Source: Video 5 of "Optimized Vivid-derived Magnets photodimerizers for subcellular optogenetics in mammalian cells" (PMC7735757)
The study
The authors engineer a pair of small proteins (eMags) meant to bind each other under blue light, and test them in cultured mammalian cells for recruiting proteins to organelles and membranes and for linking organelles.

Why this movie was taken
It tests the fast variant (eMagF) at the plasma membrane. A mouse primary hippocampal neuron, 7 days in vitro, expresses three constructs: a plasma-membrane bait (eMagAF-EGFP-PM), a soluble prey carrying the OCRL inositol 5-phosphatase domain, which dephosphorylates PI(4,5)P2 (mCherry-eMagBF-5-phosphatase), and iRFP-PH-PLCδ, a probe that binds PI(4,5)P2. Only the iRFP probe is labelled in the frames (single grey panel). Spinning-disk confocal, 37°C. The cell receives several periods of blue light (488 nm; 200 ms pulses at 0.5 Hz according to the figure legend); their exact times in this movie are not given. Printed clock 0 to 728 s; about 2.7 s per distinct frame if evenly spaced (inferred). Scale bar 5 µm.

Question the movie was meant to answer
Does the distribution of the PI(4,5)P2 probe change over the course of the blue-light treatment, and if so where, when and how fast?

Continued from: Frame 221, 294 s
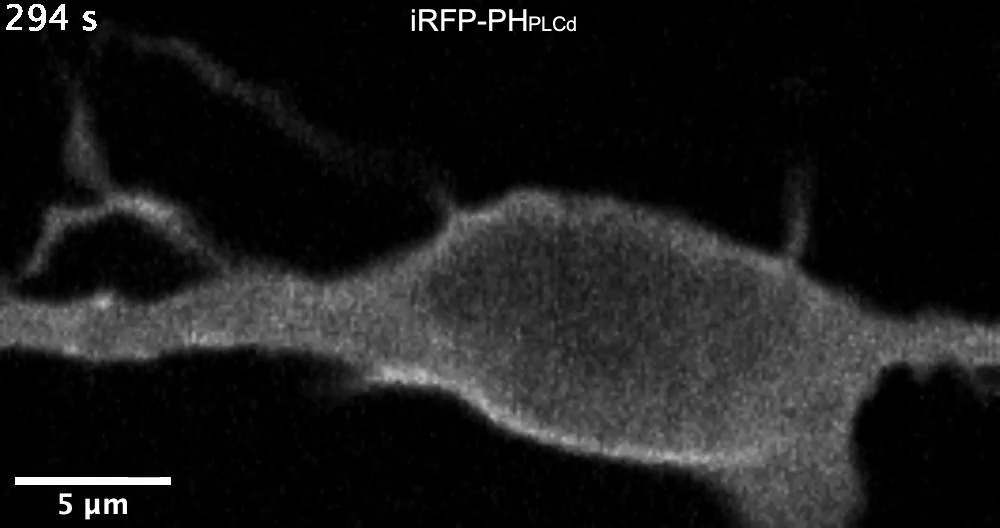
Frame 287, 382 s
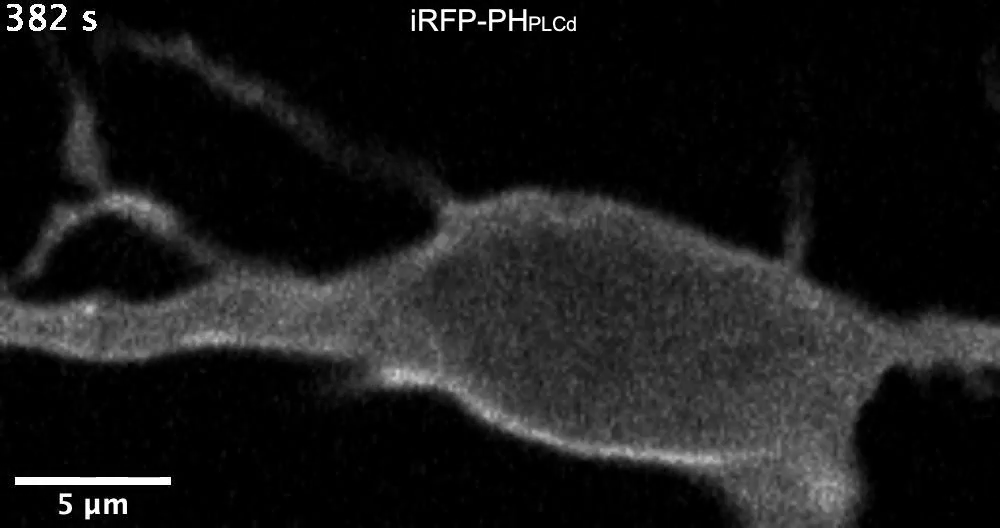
The neuron completes its third recovery and then holds its PI(4,5)P2 roughly steady in the dark, as 5-kinases and residual breakdown probably return to balance. The soma's lower rim strengthens slightly until about 308–322 s and changes little afterwards, while the cytosol keeps dimming until about 320 s and then levels off. No light marker or renewed rim loss is seen, so this is a second long dark control. Three rounds have now ended in a similar plateau, suggesting that the capacity for resynthesis is not visibly exhausted.

The nucleus contrasts less with the cytosol, and not only because the cytosol dims: its centre remains nearly a fifth brighter than before the third light period, although the cytosol is almost back to its earlier level. Probe that entered during depletion and leaves slowly is the likeliest reason, though a focus change could contribute.

The long process again lags: it is still faint at 308 s but clearer by 366–382 s, supporting slow return of PH domain along it, though focus could contribute.

A new bright patch forms in the downward process from about 332–338 s and persists to 382 s. It may be a membrane fold or ruffle, or local lipid enrichment; the probe alone cannot distinguish these.

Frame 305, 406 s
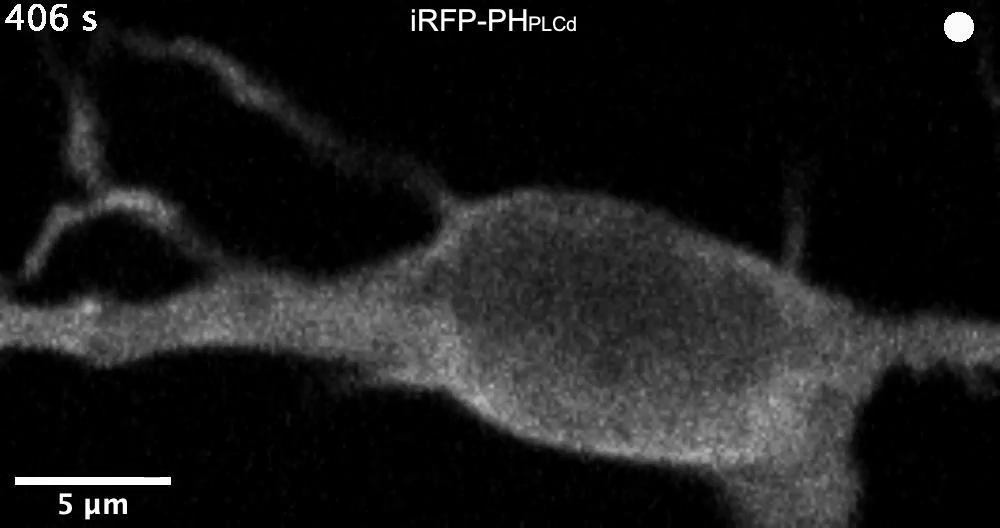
The neuron begins a fourth loss of plasma-membrane PI(4,5)P2 as blue light returns, after about two minutes in the dark. The soma's lower rim is steady through 398 s, already weaker at 400 s when the light marker is first present, and only a thin remnant at 406 s. PH domain appears in the cytosol over the same frames, brightening it most between the nucleus and lower membrane and near the base of the downward process. Recruited 5-phosphatase is probably again outpacing the kinases, with an onset at least as prompt as before and no obvious fatigue of the switch.

The bright patch in the downward process persists until 398 s, then fades by 402 s and is gone at 406 s. Its signal was therefore probably releasable, membrane-bound probe, although a fold and local lipid enrichment remain equally possible. The short process dims by more than a quarter, whereas the long one has not dimmed, again fitting slower exchange. The nucleus is more sharply outlined against the brighter cytosol, without a clear further rise in its own signal yet.

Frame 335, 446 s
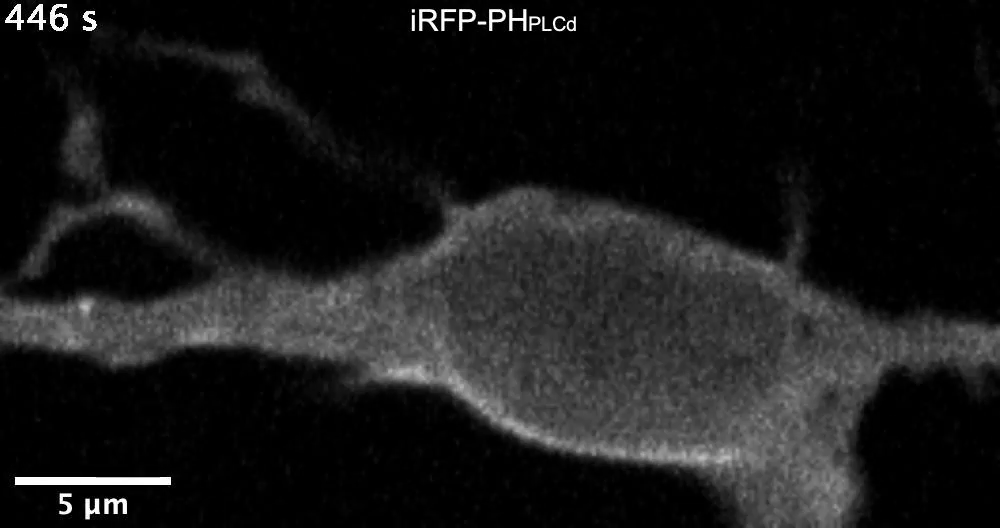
The neuron completes its fourth loss of detectable PI(4,5)P2, stays depleted while the light lasts, then begins rebuilding the lipid in the dark. The thin rim left on the soma's lower flank merges into bright perinuclear cytosol by 412 s, and at most patchy traces remain through 426 s. The marker stays on until 430 s, about 32 s rather than the 24 s of earlier rounds, and is gone at 432 s, when a weak edge is visible. The edge is nearly continuous by 438 s and sharp at 446 s, while the cytosol dims. PH domain is therefore rebinding at a pace close to earlier rounds, probably as eMagF pairs separate and 5-kinases overtake the remaining phosphatase.

The long process and thicker branch keep dimming for about 10 s or more after the light ends, even as the soma recovers, again fitting delayed probe exchange, though defocus could contribute. The centre of the nucleus brightens by about a tenth during the light and largely keeps that gain at 446 s, consistent with slow entry of probe. A tiny spot in the thick neurite stays bright throughout the light period. It may be probe in an aggregate or on a compartment the phosphatase does not reach.

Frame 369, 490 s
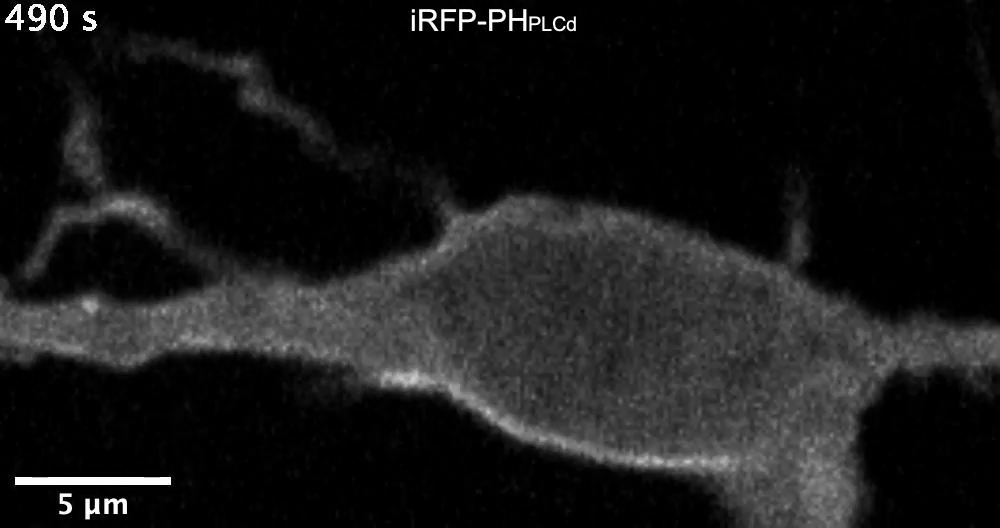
The neuron completes most of its fourth recovery and then holds its PI(4,5)P2 nearly steady in the dark, as 5-kinases and residual breakdown probably return to balance. The soma's lower rim, already sharp at 446 s, gains a little contrast until about 460–468 s, mainly because the cytosol beside it dims, and changes little through 490 s. Most rebinding of PH domain was therefore over within roughly 30–35 s of the light marker going off, as fast as in earlier rounds. This time, however, the rim levels off with about a fifth less contrast than on the third plateau, while total probe signal is only slightly lower, so bleaching alone is an unlikely cause. The longer light period may have left resynthesis incomplete, or more probe may now sit in the nucleus; a focus change could also contribute.

The bright patch in the downward process, lost in the light, is back by about 446–458 s. Its signal thus follows releasable probe, on a fold or a lipid-rich site.

The long process stays faint early on but is clearer by 490 s, and the short process also looks crisper, consistent with probe returning late along narrow paths, though focus could contribute.

The tiny spot in the thick neurite persists until about 482 s and is weaker at 490 s; it may be moving out of focus rather than losing probe.

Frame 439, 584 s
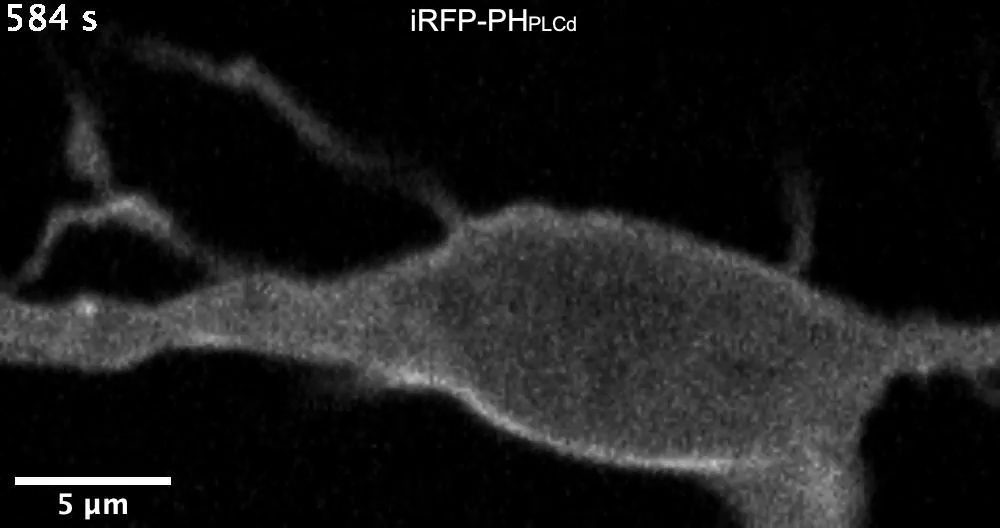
The neuron holds its PI(4,5)P2 near the recovered plateau for more than 90 s in the dark, so synthesis by 5-kinases and residual breakdown are probably balanced. The soma's lower rim stays continuous throughout, with no light marker and no surge of probe into the cytosol. Rim and cytosol are both essentially unchanged through 584 s, so the weaker plateau reached after the fourth round is stable rather than still recovering. This third long dark control again ties depletion to light.

The long process is patchy near the soma at 490 s but continuous to its base by 538–584 s, consistent with late return of PH domain, although it also straightens and may have moved into focus.

A fine projection appears beneath the thick neurite at 506–538 s and is gone by 554 s, perhaps a filopodium or a passing neighbouring process. The tiny spot in that neurite remains bright, so its weakening at 490 s was transient, favouring a focus change over lasting probe loss.

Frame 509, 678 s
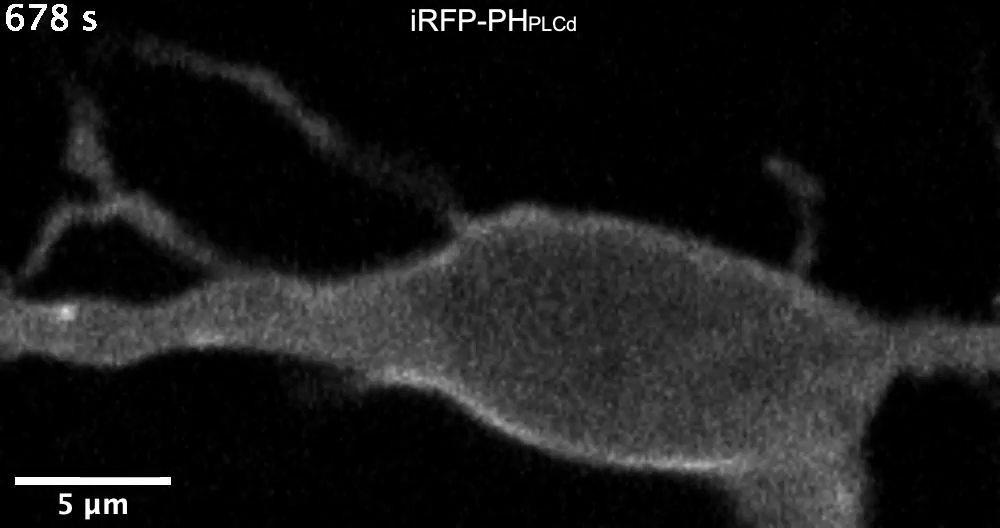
The neuron keeps its plasma-membrane PI(4,5)P2 close to the recovered plateau for another 94 s in the dark, with 5-kinases and residual breakdown probably still balanced. The soma's lower rim stays continuous, without a light marker or probe surge into the cytosol. The rim dims by about a tenth between roughly 586 and 620 s and then holds. Cytosol and nucleus dim slightly rather than brighten, so a focus change with some bleaching fits better than lipid loss.

The short process on the upper flank changes shape while still holding membrane-bound probe: a small knob appears at its tip by about 626 s, and the tip is hooked sideways by 678 s. This is probably filopodium-like, actin-driven movement, though a tip swinging into the optical section could look similar. With no light here, the phosphatase is an unlikely cause. In the downward process a compact bright focus appears abruptly near 626 s and fades by about 660 s, perhaps a membrane ruffle passing through the section.

The tiny spot in the thick neurite moves little until about 650 s, shifts roughly 0.7 µm toward the soma by 660 s, then lies about 1 µm farther away at 678 s, while the neurite itself hardly moves. This back-and-forth movement favours a mobile compartment, perhaps an endosome carried by motors, over a fixed aggregate, although a drifting aggregate remains possible.

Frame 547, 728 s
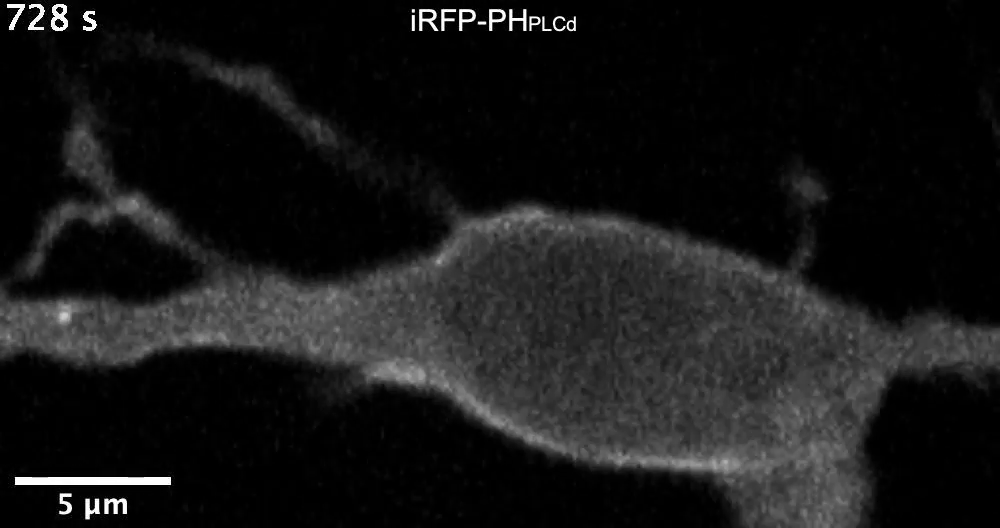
The neuron ends the movie with its PI(4,5)P2 still near the recovered plateau, held for more than four minutes since the fourth recovery, probably by balanced 5-kinase synthesis and residual breakdown. The soma's lower rim stays continuous through 728 s, with no light marker and no surge of probe into the cytosol.

The short process keeps remodelling: the knob at its bent tip swings back over the shaft by about 694 s and is a rounded knob on a thinner-looking shaft by 728 s. Actin-driven filopodial movement is likely, though the tip may be leaving the optical section. The base of the small projection looks broader and brighter at 728 s, perhaps a membrane fold or local lipid enrichment. The tiny spot in the thick neurite goes on moving, nearly 1 µm toward the soma by about 700 s and back again by 728 s, which further favours a mobile compartment over something fixed.

Overall, the soma lost its detectable rim within about 6–12 s in each of four light periods and regained most of it over tens of seconds in darkness, though less completely after the fourth and longest. This supports a fast, reversible and repeatable phosphatase switch.

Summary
This neuron's plasma-membrane PI(4,5)P2 reflects a balance between lipid kinases and phosphatases. PH-PLCδ reports it by dividing between membrane and cytosol. Blue light should recruit the 5-phosphatase through eMagF and tip the balance toward breakdown, while darkness should release it; recruitment itself is not shown.

At 0 s the soma and neurites carry a clear rim. A dot, probably marking light, is on at 12–34, 104–126, 252–274 and 400–430 s: three periods of about 24 s and a last one of about 32 s. Each time the probe leaves the membrane and brightens the cytosol, and the soma's rim is essentially lost by about 22, 114, 258 and 412 s. After the dot goes off the rim returns, sharp again within about 15–25 s, probably as eMagF pairs separate and 5-kinases rebuild the lipid, and then levels off. It recovers roughly 80–90% of its starting contrast after the first three rounds but only about 60–65% after the fourth. Total signal falls little between these plateaus, so incomplete recovery, focus change or probe held elsewhere probably matter more than bleaching. The rim stays continuous without renewed release through long dark intervals, including from about 468 s to 728 s, with a modest dimming near 590–620 s that looks like focus change.

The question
Yes, the PI(4,5)P2 probe redistributes, and the movie shows this clearly for the soma and partly for thin processes. In all four light periods it moves from plasma membrane to cytosol: half of the cytosolic brightening comes within about 3–6 s of the dot, and the rim is lost within about 6–12 s. In darkness the cytosol clears with a time constant of about 14–17 s. The key frames are 12–22, 104–114, 252–258 and 400–412 s for loss, and 36–80, 128–168, 276–320 and 432–468 s for return. Stable rims at 186–248, 322–382 and 490–584 s serve as dark controls. Rates are limited by the 2 s frames and by uncertainty in when the light starts within them. For comparison, a PH-PLCδ probe in hippocampal CA1 neurons took about 30 s for 90% recovery after glutamate-receptor-driven depletion (PMC6113233), whereas a CRY2-based OCRL recruiter needs about 5–7 min in the dark just to leave the membrane (PMC8998630). The fast recovery here therefore fits a quickly separating pair with lipid resynthesis over tens of seconds. Attributing the loss to the phosphatase is well supported but untested here, because no catalytically dead prey is shown.

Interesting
The long process lags behind the soma: it stays faint at 62 s, is distinct at 248 s and has not dimmed at 406 s when the soma's rim is nearly gone. In the first two rounds it fades sooner near the soma than farther out. Slow probe diffusion along a narrow path, or slower local lipid turnover, could explain this. I am moderately sure of the lag, but focus contributes. Z-stacks with a membrane marker and photobleaching of the probe in the process would help.

The nucleus gains signal over the light periods instead of staying empty: its centre is about 60% brighter on the last plateau than at 0 s, and a round dark inclusion, perhaps a nucleolus, becomes visible inside it. Released probe probably enters slowly during each depletion and leaves slowly, which would also keep some probe from the membrane. Confidence is moderate, because focus and out-of-plane cytosol contribute; a nuclear marker, Z-stacks and a probe with a nuclear export signal would test it.

A tiny spot in the thick neurite persists to 728 s, outlasts depletions and makes repeated shifts of about 1 µm toward the soma and back after 650 s. It may be a motor-carried endosome or a probe aggregate. Its presence is fairly certain, its identity is not. Co-imaging endosome markers and a PH mutant unable to bind lipid would separate these.

The base of the small projection beneath the soma, and a patch in the downward process, are bright in the dark, lose that signal in light and regain it. They could be PI(4,5)P2-rich sites or simply folded membrane. Confidence in enrichment is low; ratio imaging against a lipid-independent membrane marker would test it.

